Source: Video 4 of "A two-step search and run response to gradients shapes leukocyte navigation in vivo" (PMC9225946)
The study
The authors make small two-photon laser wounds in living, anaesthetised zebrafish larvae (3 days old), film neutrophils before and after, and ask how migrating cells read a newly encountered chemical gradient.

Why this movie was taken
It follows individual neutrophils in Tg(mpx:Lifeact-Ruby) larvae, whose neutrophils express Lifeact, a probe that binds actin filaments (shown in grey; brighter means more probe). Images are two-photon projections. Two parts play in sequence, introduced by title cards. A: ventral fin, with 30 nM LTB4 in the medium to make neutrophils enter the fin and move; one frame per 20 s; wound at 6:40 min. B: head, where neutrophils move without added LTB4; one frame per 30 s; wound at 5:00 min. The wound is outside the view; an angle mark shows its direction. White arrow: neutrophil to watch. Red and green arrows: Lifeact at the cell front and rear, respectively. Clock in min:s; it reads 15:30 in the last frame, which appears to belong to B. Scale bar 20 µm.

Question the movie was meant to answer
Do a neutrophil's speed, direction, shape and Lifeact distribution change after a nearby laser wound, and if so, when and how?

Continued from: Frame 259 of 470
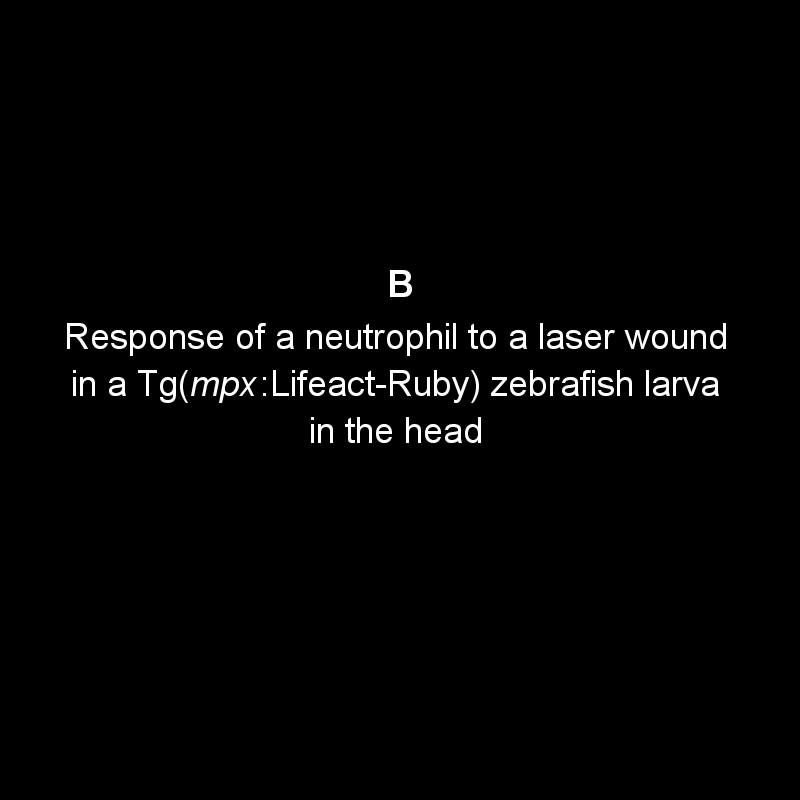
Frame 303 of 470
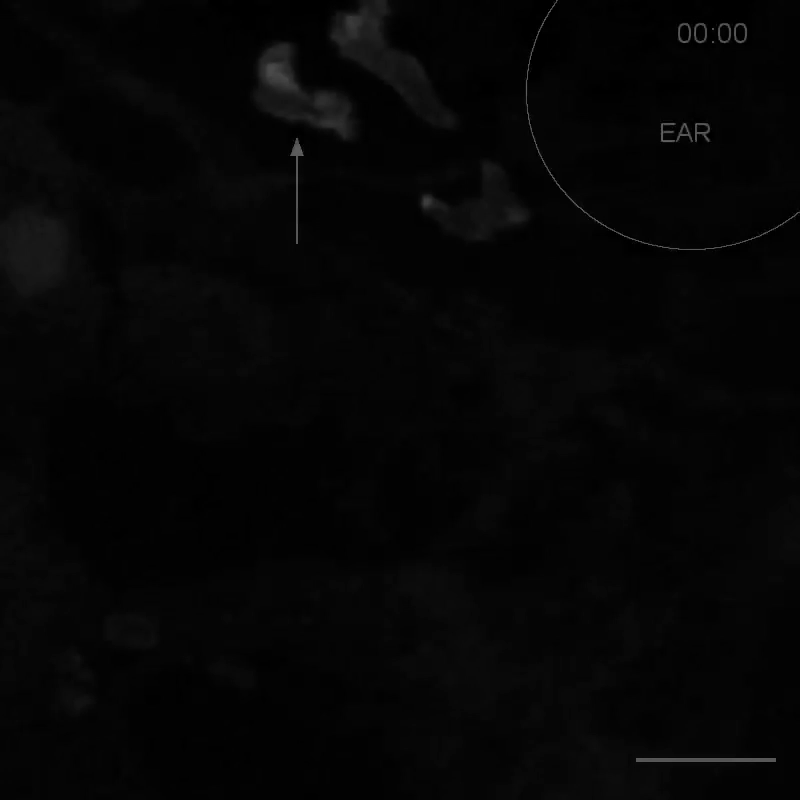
Beside the ear, three head neutrophils are elongated or branched, roughly 15–25 µm long, before any wound and without added LTB4. Since resting neutrophils are typically round, endogenous cues or the tissue itself probably keep their actomyosin cortex active, so exogenous LTB4 is not needed for this polarised form.

The neutrophil to watch is bent, with Lifeact strongest in its bulbous end away from the ear and weaker in the lobe toward it. Its neighbour likewise has a brighter, broader end and a narrower, dimmer arm toward the ear. The cell closest to the ear differs: a dim, forked, broad end faces the ear and a narrow opposite arm carries a compact Lifeact-rich tip. That resembles the dim front and bright tail of running fin neutrophils, so it may be heading toward the ear, but thickness could also produce these patches.

The clock reads 00:00, so this is a single baseline time point: speed and direction are still unknown, and the dimness is the video fading in.

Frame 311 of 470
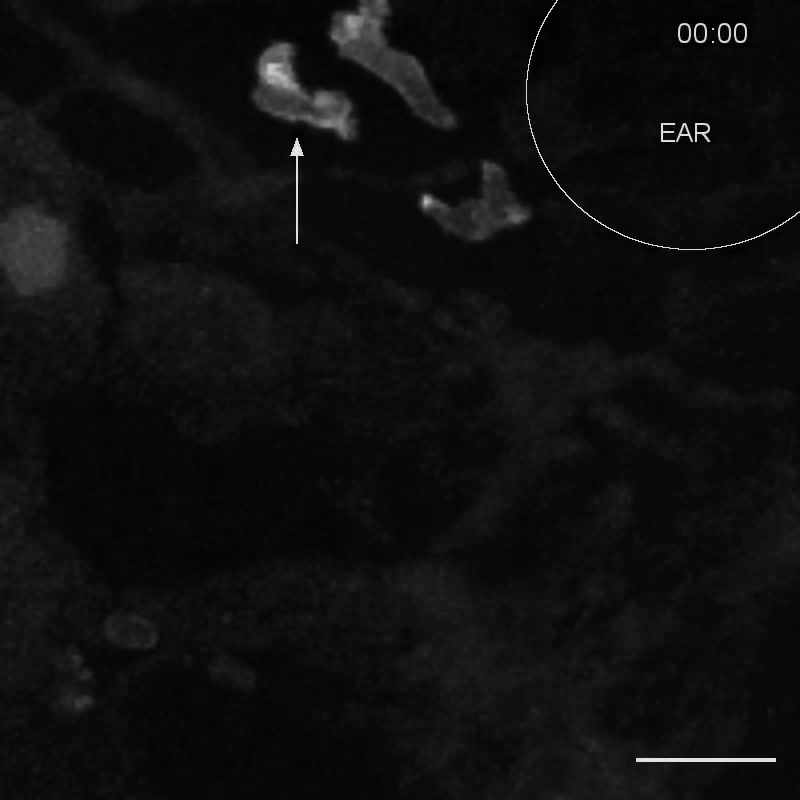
The head neutrophils are still at the same pre-wound instant: the clock stays at 00:00 and no outline changes, so the rising Lifeact signal is the video fading in, not actin assembly.

The clearer view makes two of the cells less simply polarised than I described. In the neutrophil to watch, the densest Lifeact is a compact patch inside the bulbous end, but the lobe toward the ear also has a Lifeact-lined edge and a small pointed extension. Its actin is therefore organised at both ends, and the lobe could be a young protrusion or a retracting tail. In the cell closest to the ear, one prong of the forked end also carries a Lifeact patch, which weakens my reading of a uniformly dim front, although the opposite tip remains brightest. Since actin density often failed to identify the leading edge in the fin, displacement must decide which ends lead here too.

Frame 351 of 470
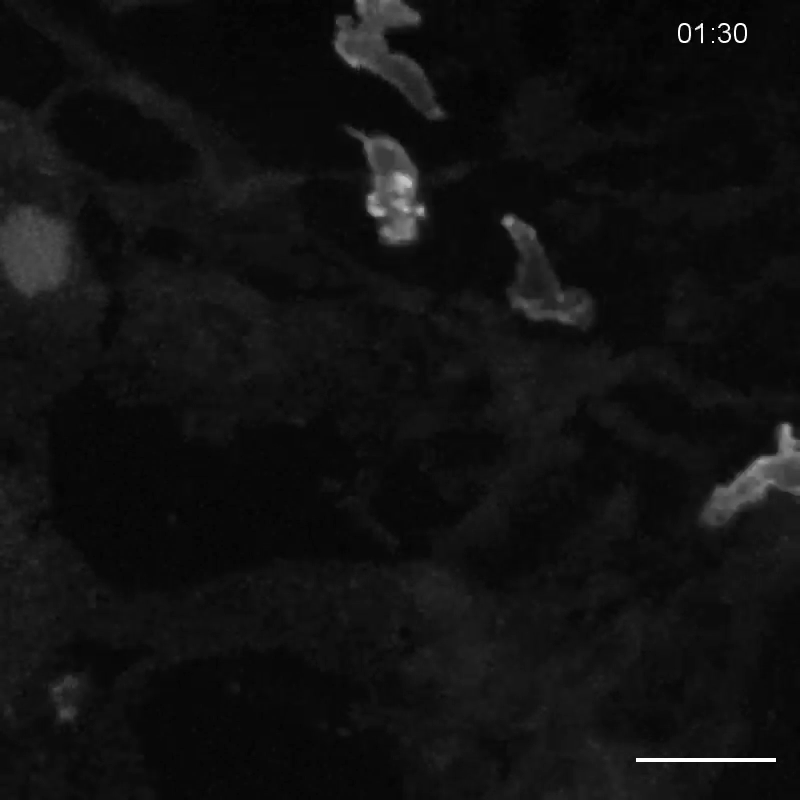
Still before the wound and without added LTB4, the head neutrophils are migrating at fin-like speeds. The neutrophil to watch most likely led with its lobe toward the ear: its front gains about 17 µm in 90 s (about 11 µm/min) and its rear about 15 µm. Its Lifeact-rich bulbous end was therefore probably the rear. Lifeact is now dense in a knobbly front half with small side lobes, while the rear is smoother and tapers to a thin tail, probably a retraction fibre. Dense frontal Lifeact can thus occur without a wound, though one time point cannot show whether the cell is still advancing.

The cell closest to the ear kept its bright-tipped arm as the tail, as guessed. Its fork is gone, and a broad, Lifeact-rimmed front carries it past the ear, on a course similar to the marked cell's. A shared tissue path or endogenous cue could explain this, so common heading alone will not prove wound guidance here. The third cell's narrow arm withdraws only about 2 µm, and a fourth neutrophil has entered.

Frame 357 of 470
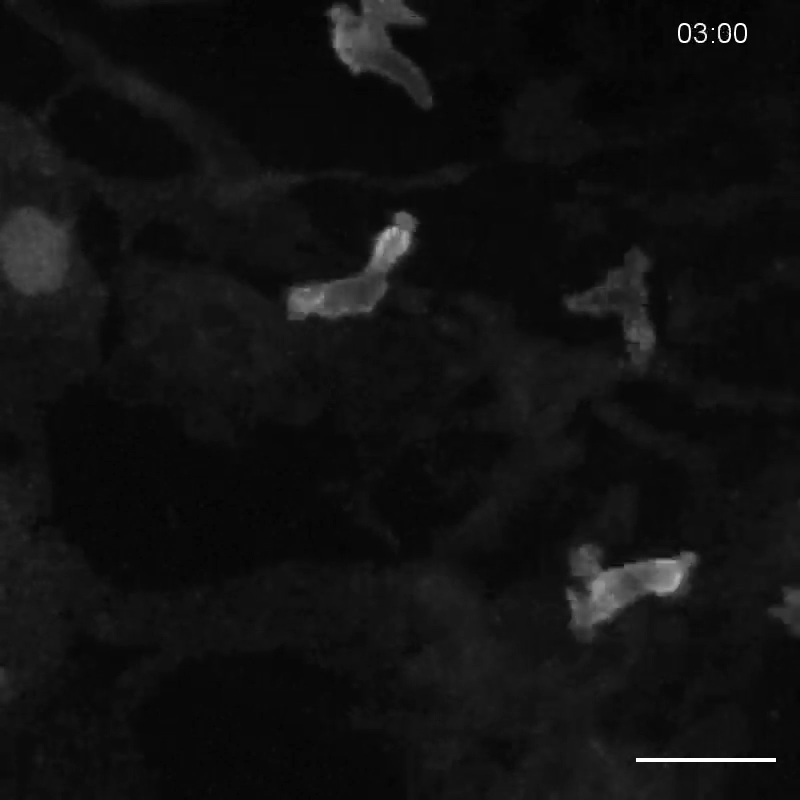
Before the wound, the head neutrophils steer without added LTB4 by moving beyond old actin-rich regions and dividing their fronts. The neutrophil to watch first slows, gaining about 4 µm by 02:00 with Lifeact still dense at its front. A dimmer lobe then pushes beyond a narrowed neck at 02:30 and surges about 10 µm by 03:00, almost at right angles to the earlier course. The Lifeact-rich region barely shifts in the tissue and so becomes the rear, perhaps because anchored cortical actin contracts there as new protrusion flows ahead. Frontal Lifeact during a slowdown is therefore not wound-specific.

Its neighbour turns the opposite way, fans out, then splits into two opposed lobes, so my suggestion of a common path or cue is weakened. The newly entered neutrophil also forks after a burst of about 20 µm/min, while its Lifeact-dense rear catches up. The third cell stays nearly in place.

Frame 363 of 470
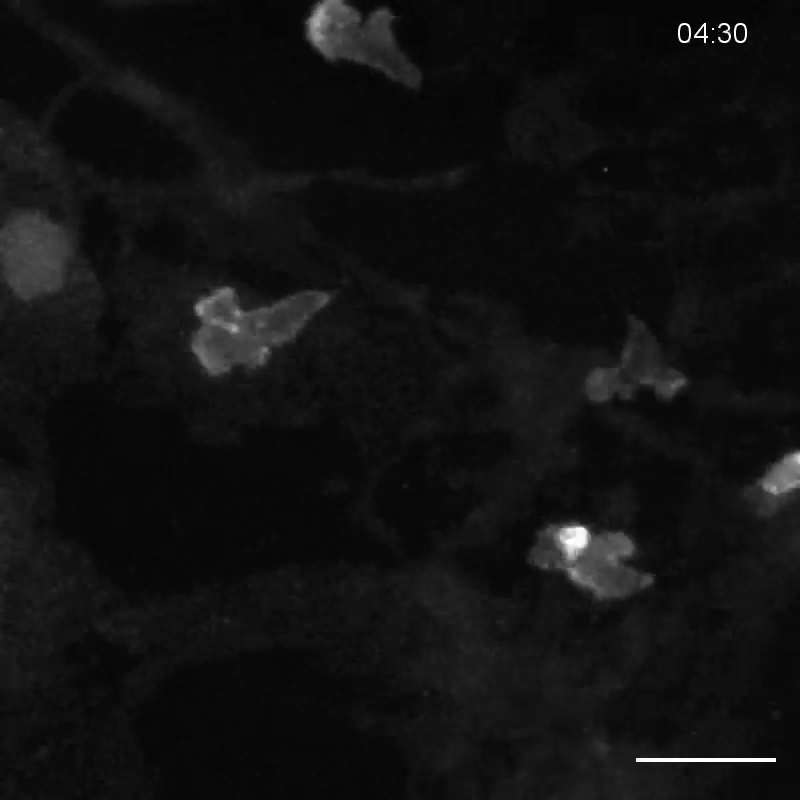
Thirty seconds before the wound, the neutrophil to watch is already slowing and splitting its front. Its front gains about 8 µm by 03:30, 5 µm by 04:00 and under 2 µm by 04:30. The Lifeact-dense rear does catch up, moving about 15 µm in the first minute before it too nearly stops. As it retracts, it tapers and dims, supporting the earlier idea of actomyosin contraction there. Lifeact now edges the front lobes and the seam between them, where two cortices may simply lie together. Probably these protrusions compete for Rac activity and membrane, and none has won.

The neighbour absorbs its side lobe, advances about 4 µm, then forks again. The newly entered neutrophil gathers a very dense Lifeact focus at its front, and by 04:30 a dim lobe has pushed out beyond it. Stalling, lobing and frontal Lifeact in several cells at once are therefore baseline behaviour in the head, so a pause just after 05:00 would be weak evidence of a wound response.

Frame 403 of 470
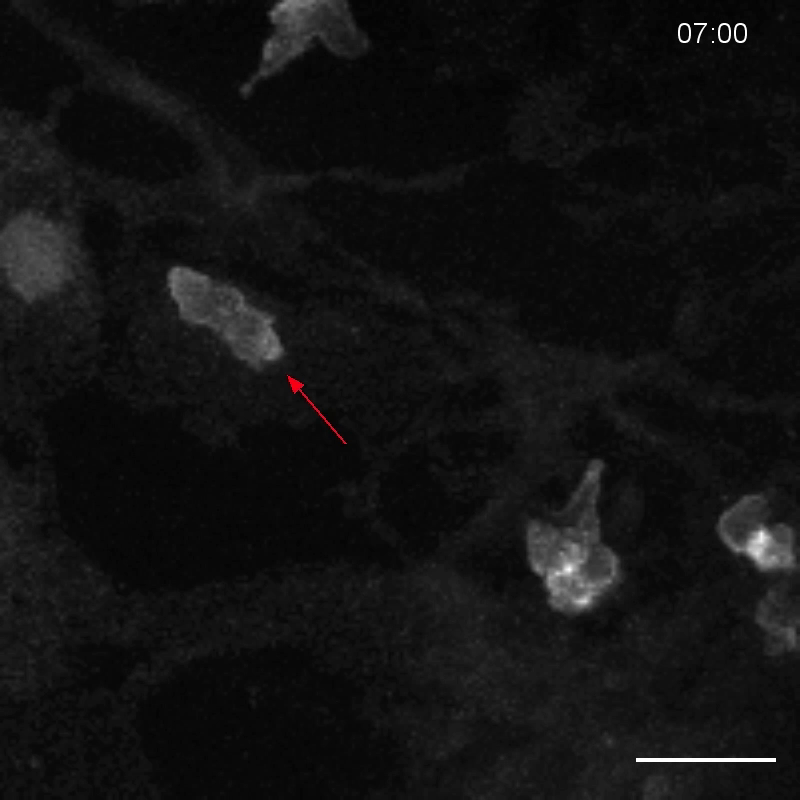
The neutrophil to watch has stopped advancing away from the wound and has begun, slowly, to reverse toward it. Just before the wound it had broken its earlier deadlock: by 05:00 the lobe facing away from the wound had won, gaining about 8 µm as a dim front while the tapered rear retracted. This front coasts on for about 4 µm to 05:30, with the side tail gone and Lifeact dense at the wound-facing end, then the former rear. By 06:00 the front has begun to retract, and the wound-facing side puts out two short lobes, both richer in Lifeact than the body. One is soon withdrawn, and the other extends. By 07:00 both ends have shifted about 5 µm toward the wound since 05:30, at only 2–6 µm/min against a pre-wound average near 12. The cell is a blunt column with Lifeact now fairly even, slightly denser at the wound-facing tip (red arrow). Probably attractant receptors there have raised Rac activity and relaxed contractility; in neutrophil-like cells, slow or weakly polarised cells can be turned by input at the rear, while a strong myosin-rich rear resists it (PMC8595366).

The stall no longer simply continues the baseline slowdown, because the cell was advancing at 05:00. The dim neighbour runs wound-ward from 05:30 and by 07:00 overlaps the bright cell as a tailed cluster. The cell farthest from the wound sends out a new arm of about 14 µm by 06:30, then partly withdraws it.

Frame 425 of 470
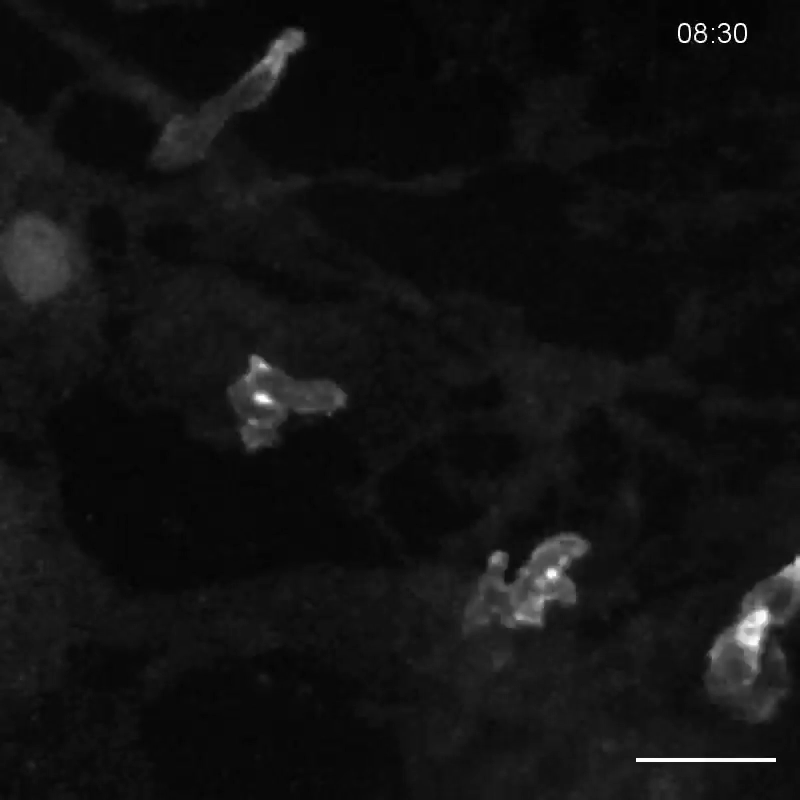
The neutrophil to watch picks up speed toward the wound and completes its reversal. By 07:30 its former front has retracted about 6 µm more while the wound-facing end advances only 3–4 µm, so the cell compacts into a ruffled body with Lifeact spots around its edge. The old polarity has probably been largely dismantled, with Rac activity briefly competing around the cortex. By 08:30 the cell body has shifted roughly 14 µm wound-ward since 07:00, but the new front is forked: a smooth, dimmer arm and a shorter lobe diverge from a bright Lifeact focus, perhaps a contractile junction or a fold. Unlike the marked fin cell, whose front already faced the wound, this cell had to rebuild one.

The neutrophil farthest from the wound re-extends the arm it had partly withdrawn: the arm shrinks to a stub by 07:30, then becomes a broad, dim front, gaining about 18 µm by 08:30, with Lifeact concentrated at the opposite tip. It runs mostly across the wound direction, so a new front alone does not establish guidance. Two other cells, overlapping at the edge of the view nearer the wound, instead run wound-ward from 07:30, their shared body advancing about 10 µm by 08:30 with Lifeact dense toward the rear of the brighter one. The overlapping cluster loses its long tail and spreads into branches with little wound-ward progress.

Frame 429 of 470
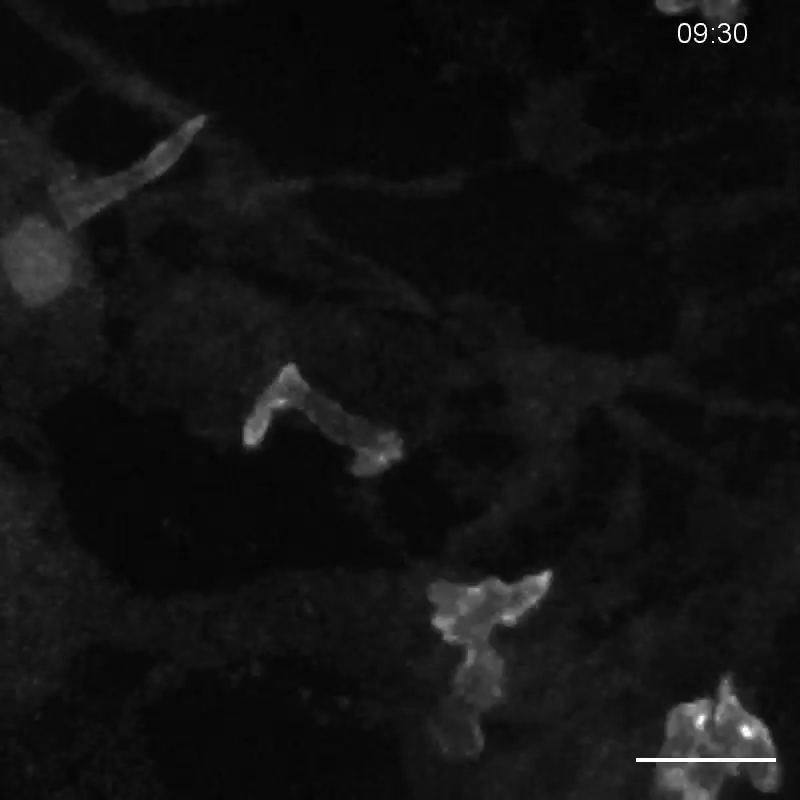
The neutrophil to watch resolves its forked front and turns the losing branch into its rear. At first both arms grow: by 09:00 the shorter lobe has lengthened about 8 µm while the smoother arm gains only about 3 µm and bends toward the wound. By 09:30 that bent arm gains another 7–8 µm, and its rival retracts by about the same distance. The bright Lifeact focus at the fork has dispersed by 09:00, with Lifeact now lining the elbow and then concentrating in the shrinking arm, which fits actomyosin contraction. The winner has a dim shaft and a ruffled, Lifeact-rich tip. Probably the wound gradient favoured Rac activity in this arm, making the turn a competition rather than a clean reversal.

The neutrophil farthest from the wound still runs mostly across the wound direction, its rear moving nearly 20 µm/min, so vigorous migration need not mean wound guidance. The pair at the edge of the view does run toward the wound, about 15 µm in this minute, with broad, dimmer fronts. From the overlapping cluster, a dim beaded column now extends wound-ward, either a new front or the dimmer cell emerging.

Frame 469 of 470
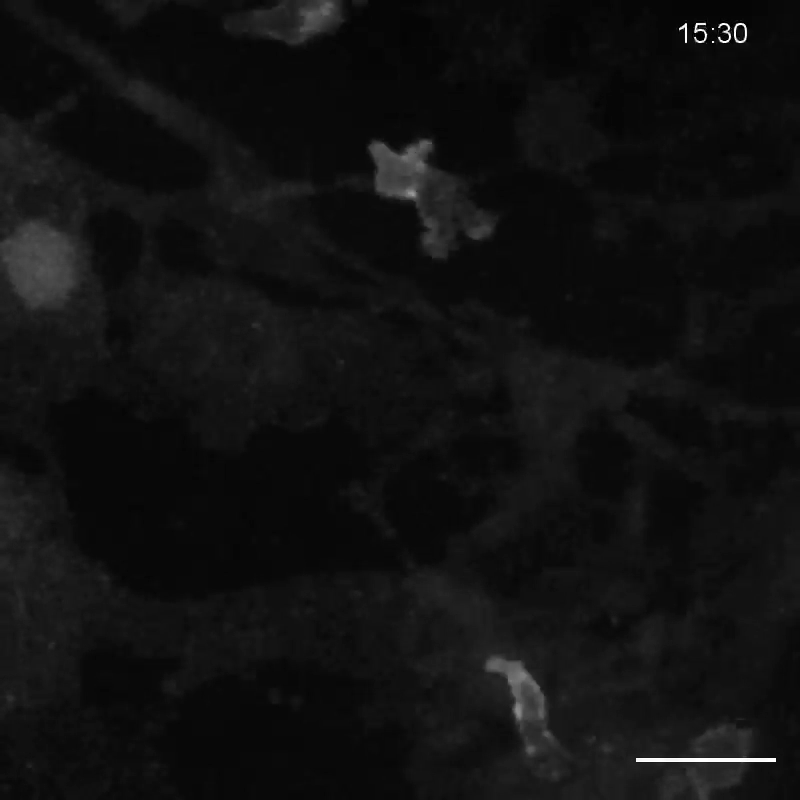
The neutrophil to watch now migrates as an ordinary polarised cell toward the wound, still refining its course by front competition. By 10:00 its losing arm has been absorbed into a narrowed, Lifeact-dense rear (green arrow), probably through myosin contraction. Its dim front forks, and by 10:30 one lobe strays; by 11:00 that lobe has shrunk to a Lifeact-dense stub at the rear, and by 11:30 a single front points wound-ward. From 10:00 to 13:00 the cell advances at roughly 11 µm/min, close to its pre-wound speed, so it gains direction rather than extra speed. At 13:30 it spreads into dim lobes and then nearly stops, with two arms splayed from a bright Lifeact focus from 14:00 to 15:00. By 15:30 one arm has been lost and the cell is again a single wound-facing column with a denser rear.

The overlapping cluster was two neutrophils: by 10:00 the dimmer one is leaving ahead, and the brighter one follows wound-ward with a Lifeact knob at its tail. The pair at the edge has also reached the wound side of the view by 10:00. Others do not follow: the cell that began farthest from the wound makes a U-turn and travels across the wound direction, while a newcomer runs across too and only later extends dim lobes wound-ward. Guidance without added LTB4 is thus likely but not uniform, perhaps because the cue or the cells' sensitivity varies.

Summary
Neutrophils migrate by coupling a protruding front to a contracting rear, probably through Rac-driven actin assembly and myosin II, though the movie shows only Lifeact and movement. In the fin with LTB4, they crawled in scattered directions before wounding, pausing, forking, bursting and once reversing. After the 6:40 wound, the followed cell made almost no net progress for a minute, with Lifeact densely gathered at its retained front by 7:40. It resumed by 8:00, stretched, and ran roughly toward the wound until 13:20, choosing among front branches and often carrying dense Lifeact at its tail. Its neighbour slowed, then turned the same way.

Head neutrophils also moved, forked and stalled without added LTB4. The followed cell was advancing away from the wound until 5:30. By 6:00 that front was retracting and short Lifeact-rich lobes appeared on the wound-facing side; it crept about 5 µm wound-ward by 7:00, sped up, resolved a forked front by 9:30, then migrated toward the wound with a Lifeact-dense rear by 10:00. Four other cells went wound-ward, but two ran mainly across that direction.

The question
The movie answers it partly. Direction changes most clearly. Fin neutrophils share a roughly wound-ward heading from 8:00–9:00 (frames 197–257, against scattered headings in frames 89–121), although the followed cell was already surging that way in the 40 s before the wound. The followed head cell turns round between 5:30 and 8:30 (frames 397–425) and heads wound-ward to 15:30 (frame 469). Speed drops first: net movement is only about 1 µm in one minute in the fin (frames 140–185), and the head cell slows from a mean of 12 to about 4 µm/min between 5:30 and 7:00. The fin cell then accelerates to 15–20 µm/min for over a minute, against about 4 over its first six minutes, and later slows to about 6. Its neighbour and the head cell only regain their baseline speeds. Shape becomes beaded and stretched, or blunt, then polarised. Lifeact gathers at the fin cell's front, or at the head cell's wound-facing end, then at the rear. Similar stalls and frontal Lifeact before wounding (frames 101–111, 351–363), a small backward shift of the tissue or cells just after the fin wound, few cells and no unwounded control leave causation unproven.

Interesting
1. Lifeact density often fails to predict the next leading edge: dimmer lobes push beyond Lifeact-rich regions, which become rear (head, 2:30–3:00), or win forks (fin, by 11:20). Yet Lifeact-rich lobes also start the head cell's reversal at 6:00. Dense cortical actin may sometimes resist protrusion and sometimes drive it. I am moderately sure, since thickness and Lifeact's competition with cofilin and myosin for filaments (PMC7717565) confound this. Test: image Lifeact with a volume marker and Rac and myosin reporters.

2. The rear advances in steps, with tail Lifeact denser around jumps (fin, by 9:40 and 11:00) than in the stall between them. Contraction may be intermittent, perhaps releasing adhesions. I am fairly sure of the steps, less sure of the cause. Test: image myosin and adhesion markers at shorter intervals, and partly inhibit ROCK.

3. Head neutrophils respond unevenly: most go wound-ward, but the one that began farthest away grows, withdraws and regrows an arm, runs mostly across the wound direction, then makes a U-turn. Cue access, receptor state or tissue tracks may differ. Confidence is low, with so few cells. Test: track many cells against wound distance and tissue structure, with mosaic loss of receptors.

